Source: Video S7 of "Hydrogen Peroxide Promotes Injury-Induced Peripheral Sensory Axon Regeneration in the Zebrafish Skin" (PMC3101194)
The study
The authors amputate the larval tail fin, cut single axons with a laser or ablate skin cells, film the peripheral axons of touch-sensing Rohon-Beard (RB) neurons in the skin, and test whether hydrogen peroxide (H2O2) influences their growth.

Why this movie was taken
It is the loss-of-function test. The larva was injected with a morpholino against duox1, which encodes the main H2O2-generating enzyme in the larval fin, and the distal third of the caudal fin was cut off with a needle. RB axons are labelled with GFP (shown white on black; which GFP reporter was used is not stated for this movie). Single panel, opening with a text card. Frames are maximum projections of confocal stacks (3 µm steps, 20× objective), taken every 30 min for 12 h, 78-90 h post-fertilization; the methods describe correcting projections for specimen movement. Red lines labelled "Trajectories" are axon-tip paths drawn by the authors. No clock or scale bar is seen in the frames supplied.

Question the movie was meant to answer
How do RB axon tips in the fin behave over 12 h after amputation when duox1 is knocked down?

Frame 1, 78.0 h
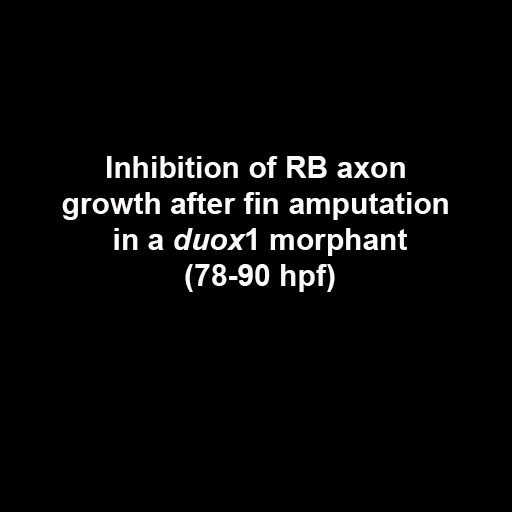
Rohon-Beard neurons are touch sensors whose cell bodies sit in the dorsal spinal cord and whose peripheral axons branch as free endings within the larva's thin, two-layered epidermis, including the fin fold. In other work on larval fins, wounded epithelial cells use Duox1, an NADPH oxidase family enzyme at the cell membrane, to release H2O2 within minutes, forming a gradient that is highest at the wound margin and helps draw in leukocytes. Cutting off the distal fin severs axon endings along with skin, so the remaining stumps must regrow into epidermis that is itself closing and repairing. The experiment asks whether skin-derived H2O2 promotes that growth: the morpholino should lower Duox1 throughout the larva, leaving injury in place while weakening the oxidant signal. If the signal matters, GFP-labelled tips should advance poorly; if axons rely on intrinsic regrowth or other wound cues, they should still extend.

No tissue is visible yet, so the state of the axons at 78 h cannot be judged. The card announces inhibited growth, which is the authors' conclusion, still to be tested against the tips. With no uninjected amputated larva alongside, this movie alone cannot measure how much growth is lost.

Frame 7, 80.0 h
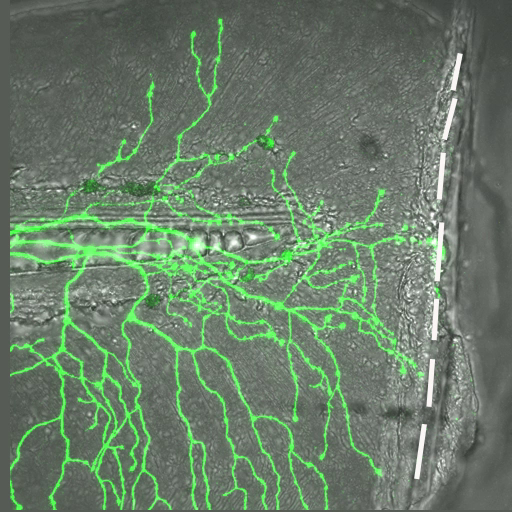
RB axons have plenty of arbor left in the remaining fin, so a lack of surviving axon would not explain poor regrowth here. GFP-labelled trunks run along the tapering notochord, whose vacuolated cells look intact, and branch into the fin fold, more densely ventrally than dorsally. Most visible tips stop short of the roughened wound margin (the dashed line probably marks the cut), while a few branches from near the notochord tip come close to it.

Beaded shafts and swollen ends could be retraction bulbs, paused growth cones or ordinary varicosities; one time point cannot separate them. Scattered GFP spots at the margin may be fragments of severed axons, which are known to degenerate after cutting, or debris. Fine striations in the fin fold are probably actinotrichia, the collagenous fibres that stiffen it.

This is the first view of tissue, probably an orienting still, so it gives a starting layout and no measure of growth. Duox1 loss and H2O2 are not visible.

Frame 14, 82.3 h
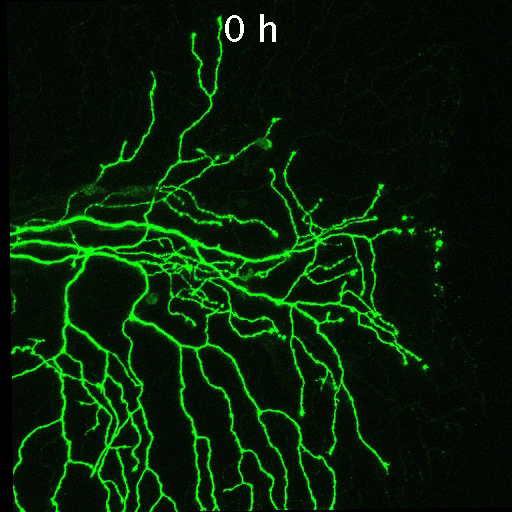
The RB axons are at their starting state: this frame's own clock reads 0 h, so it marks the baseline of the recording, about 78 h post-fertilization. The still labelled 80.0 h was therefore not a later biological stage. The same trunks, forks and swollen endings are present in both, and the slight offsets affect neighbouring branches together, as a change of alignment would. No tip can yet be said to have grown or retracted.

GFP alone shows more clearly where axons are continuous. The shaft running from the notochord tip toward the cut gives way to separate beads, with more spots lined up along the margin. These are probably pieces of severed axon, whether sheared by the needle or already degenerating, so they should not count as advanced tips. Behind them, the bright intact branches end short of the margin. The skin they face is not bare, because a network of very weakly labelled processes, probably other sensory axons, spreads through the dorsal and distal ventral fin almost to the wound edge. Regrowth can be followed only in the bright axons, so it depends on what those tips do next.

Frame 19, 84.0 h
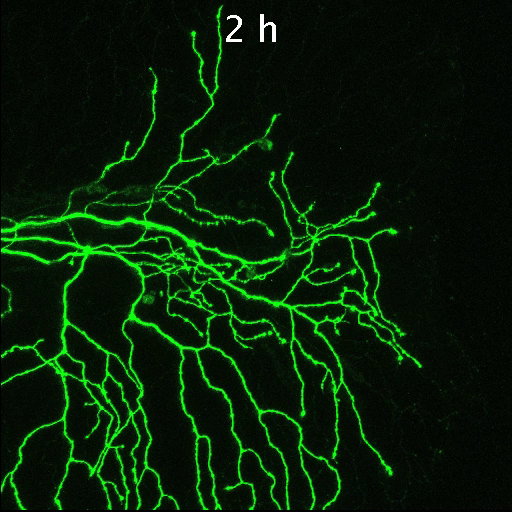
The RB axons nearest the cut survive but barely advance, while the severed pieces beyond them disappear. The clock reads 2 h (roughly 80-80.5 h post-fertilization). The GFP of the spots along the wound margin falls by about four fifths within the first hour and is almost gone now, and the beads beyond the central shaft dwindle to a faint speck. This supports reading them as axon debris. In other work, larval keratinocytes engulf such debris (PMC10110399) and transection damage largely resolves within an hour (PMC11361710). Here uptake, shedding or fragment breakdown could each explain the loss, and its normal pace suggests that full Duox1 levels were not needed, if the knockdown worked.

The intact stump now ends in a rounded tip at nearly its original position, and its neighbours also hold their ground. A short beaded spur just beyond the notochord tip withdraws or breaks down by 2 h. The neurons can still grow: a far dorsal tip and the long ventral tip extend modestly, and a new side branch lengthens below the notochord. Growth is therefore sparse rather than abolished. In the authors' amputated larva without the morpholino, leading tips already extend toward the wound by 2 h, so a normal lag after cutting is a weak explanation, although that is one larva against another.

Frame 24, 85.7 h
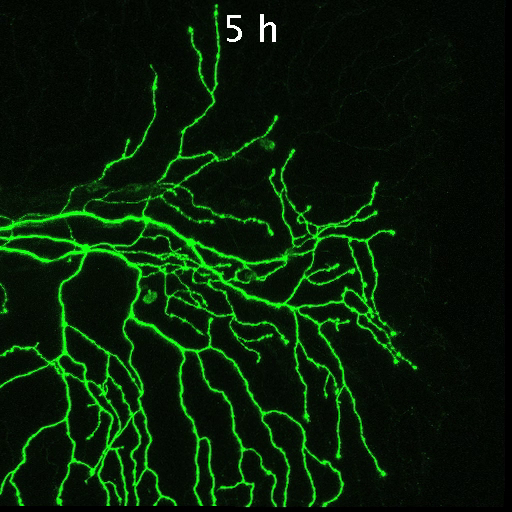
The RB axon tips facing the cut stay stalled, so by the 5 h clock reading a brief lag after injury is a still weaker explanation. The endings beyond the notochord tip hold their places, and the ventral ones gain no ground toward the margin; any slight retreat is hard to separate from tissue shift. Their shafts stay continuous, which argues against degeneration.

The neurons still remodel locally. One fine twig below the notochord lengthens, while a neighbouring side branch pulls back, opening a gap where it had met another branch. Cytoskeletal and membrane supply are therefore probably sufficient for growth, and what is missing may be a permissive or growth-promoting state near the wound, consistent with low H2O2. Without a control larva in this recording, that remains inference.

Beside a proximal trunk, a small GFP-positive speck moves steadily toward a dim rounded body and now lies over it in the projection. Overlap does not show uptake: the speck could be axon debris carried by a mobile cell that is merely passing. Very faint lines in the dorsal fin form a branching network and are probably weakly labelled axons, but their growth cannot be judged reliably.

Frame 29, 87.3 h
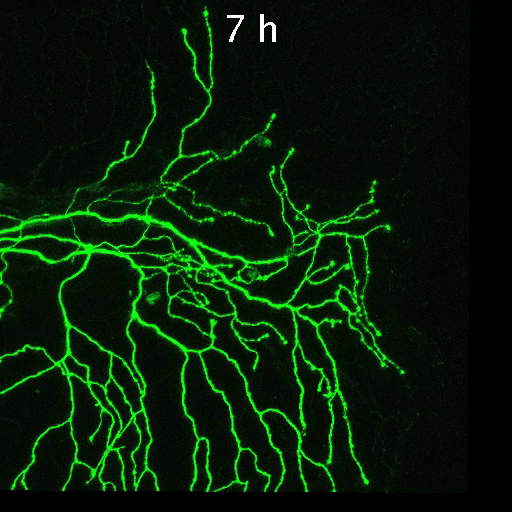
RB axons remain largely stalled at the clock's 7 h (roughly 85-85.5 h post-fertilization), so the failure to advance now looks sustained. What moves most is the skin around them: the faint line of specks along the wound margin shifts toward the body much farther than the tips do, mostly in the last hour or so. The gap ahead of the central ending shrinks to about half its starting width although the axon has not grown. Tips, forks and neighbouring shafts share a smaller bodyward shift and the proximal trunks hold, so the distal fin is probably tilting, curling or contracting.

Growth capacity still shows as small, local exceptions. One ventral axon sends a thin process beyond its formerly rounded end, and a fine side branch below the notochord lengthens to meet an adjacent branch. Rounded endings can therefore restart, so they are not all dead stumps. Low oxidant signalling could leave such exploration intact but fail to sustain outgrowth, though morpholino toxicity or delayed healing could do the same.

Several distal shafts look more beaded but keep their course, which falls short of degeneration. The small GFP speck reappears on the far side of the dim rounded body by 6 h and then lies beyond the trunk. It was not engulfed there; it is probably debris carried by a migrating cell, while the body itself barely moves.

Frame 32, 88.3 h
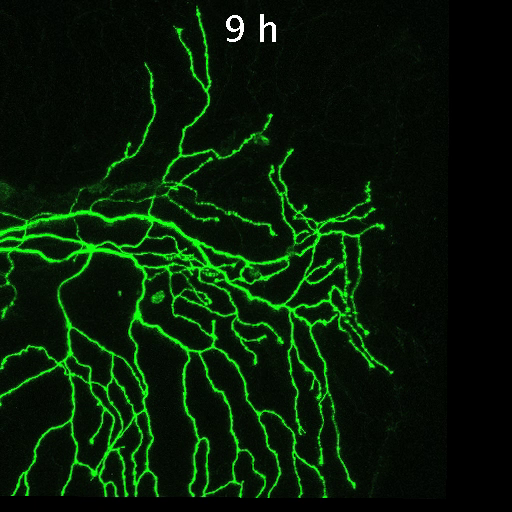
The RB axon tips facing the wound still gain no ground at the clock's 9 h (about 87 h post-fertilization). The distal axons all lie closer to the body, but tips, shafts and forks moved together while the proximal trunks held, and the wound margin came in farther still. The central ending is now separated from the margin line by only about a third of its first gap, because the margin approached. Tilting, curling or contraction of the distal fin fits this better than axons retracting. The authors' uninjured larva shows the same bodyward drift of its distal tips, so wound contraction is not required.

The stalled endings are still active. The ventral axon that had pushed out a thin process now ends in a tiny fork but has gained almost no length since 7 h, suggesting its tip probes without sustaining advance. A short side branch just beyond the notochord tip lengthens slightly toward neighbouring branches, and a faint side process begins to leave a wound-facing axon next to the central shaft.

Several distal ventral shafts look smoother, so their earlier beading was probably reversible or a focus effect, while the most dorsal wound-facing ending has become more knotted. Living axons that explore but do not extend fit a missing growth-promoting wound signal such as H2O2, though general morpholino effects remain possible.

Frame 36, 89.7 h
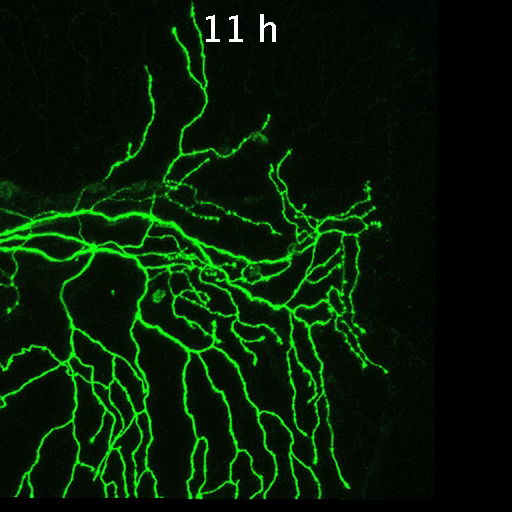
The RB axons keep remodelling their tips without growing back into the wound region, and by the clock's 11 h (about 89 h post-fertilization) the clearest change is at the central wound-facing ending. A neighbouring axon extends a side process that meets or overlaps the central shaft by about 10.5 h and is still there now. Beyond that point the central shaft narrows to a dim neck and its swollen end breaks up into a row of beads. This could be early die-back, local fragmentation or a retracting tip; the movie does not show which, nor that the contact caused it.

Other endings remain active. The ventral axon with the tiny fork loses it: one prong persists as a thin tip that edges toward the adjacent axon, and the other is presumably withdrawn. A branch just dorsal to the notochord sends a pointed process tailward from its rounded end.

The small bodyward shift is again shared with neighbouring shafts, and the margin line has come in farther, leaving the central bulb close to it without any advance of its own. So 11 h after the baseline, tip dynamics persist while net outgrowth does not, which argues further against a simple delay. Reduced Duox1-derived H2O2 could explain this, but the movie shows neither H2O2 nor a control larva, so that link remains inference.

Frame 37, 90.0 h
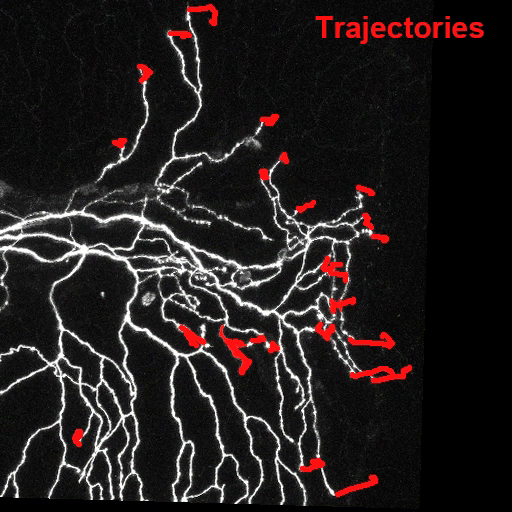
The RB axons end with most of their arbor intact but little net outgrowth toward the wound, and the authors' tip tracks summarise this. The still has no clock but is probably the 12 h endpoint. The exception to continuity is the central wound-facing ending, which remains a short row of beads beyond a thin neck. Most tracks are short and folded, as expected of tips that probe and pull back.

The longest distal tracks lead from the wound side back to tips now nearer the body. They cannot be read as growth toward the cut, nor wholly as retraction, because forks and even proximal trunks shift bodyward in this last step, so residual specimen movement contributes. Distal tracks run bodyward in the authors' uninjured larva too. Clearer growth is local: the fine branches below the notochord leave oblique ventral tracks, and the far dorsal tip's path begins with a short outward step, matching its early extension.

The contrast with the authors' amputated larva without the morpholino is strong, since there many tracks run far out toward the wound. Another amputated duox1 morphant, given H2O2, has several longer tracks, though not all lead to the cut. Duox1-knockdown axons thus survive and explore without sustained advance, consistent with H2O2 promoting regrowth, but these are single larvae and morpholino toxicity remains possible.

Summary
Rohon-Beard neurons sense touch through free axon endings in the fin epidermis. In other work, wounded epidermis makes H2O2 through Duox1, so the morpholino should weaken that signal while leaving the cut in place. At clock 0 h (about 78 h post-fertilization), intact, brightly GFP-labelled branches end short of the wound, with probable severed-axon fragments beyond them and a network of much fainter processes around them. About four fifths of the margin fragment signal is lost within 1 h, while the surviving stumps hold their ground. Growth is sparse and local: a fine twig and a side branch below the notochord lengthen, and the far dorsal tip advances a little early on. From 5 to 11 h, endings probe, fork and withdraw without advancing. The distal arbor drifts toward the body, and the wound margin drifts farther, most sharply around 7 h, so the gap ahead of the central ending narrows without growth. From about 10 h that ending thins and beads just beyond the place where a neighbour's side process meets it. At the end, probably 12 h, the rest of the arbor is continuous.

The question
After duox1 knockdown, RB tips mostly stall, with short back-and-forth movements and no net outgrowth toward the wound over 12 h. The 0, 5 and 9 h frames show this directly, and the final tracks agree: most are short or folded, and the long distal ones end nearer the body. Tissue displacement contributes to those long tracks, so true retraction cannot be measured from them. The movie answers clearly how these tips behave, with a few local exceptions below the notochord. By itself it only partly supports a need for Duox1 or H2O2. The authors' companion movies help: amputated axons without the morpholino extend toward the wound by 2 h and cross much of the cleared fin later, and a morphant given H2O2 has several longer tip tracks. Each is one larva, and no movie examined here reports H2O2.

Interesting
1. Probable axon fragments vanish from the wound margin by 2 h despite knockdown, about as fast as in the amputated larva without the morpholino. Debris clearance may need less Duox1 than regrowth does. The loss is clear; engulfment is a guess. Separately, a GFP speck travels past a stationary rounded body and across a trunk, probably inside a mobile cell. Label epidermal cells and macrophages, and compare clearance in controls and morphants.

2. Contacts between axons have different outcomes. Below the notochord, a side branch withdraws from a neighbour by 5 h, but near the wound a side process meets the central shaft by 10.5 h and stays, while the shaft's end thins and beads. The rearrangements are clear; contact is uncertain in projections, and neither repulsion nor competition is shown. Label single neurons in different colours, then ablate one partner.

3. The distal arbor and, more strongly, the wound margin move bodyward while proximal trunks hold. Distal tips drift the same way in the uninjured larva, so tilt, curling or mounting may explain it better than wound contraction. I am fairly sure of the shared displacement, not of its cause. Track epidermal nuclei in three dimensions, with and without myosin inhibition, and measure tips relative to nearby skin cells.

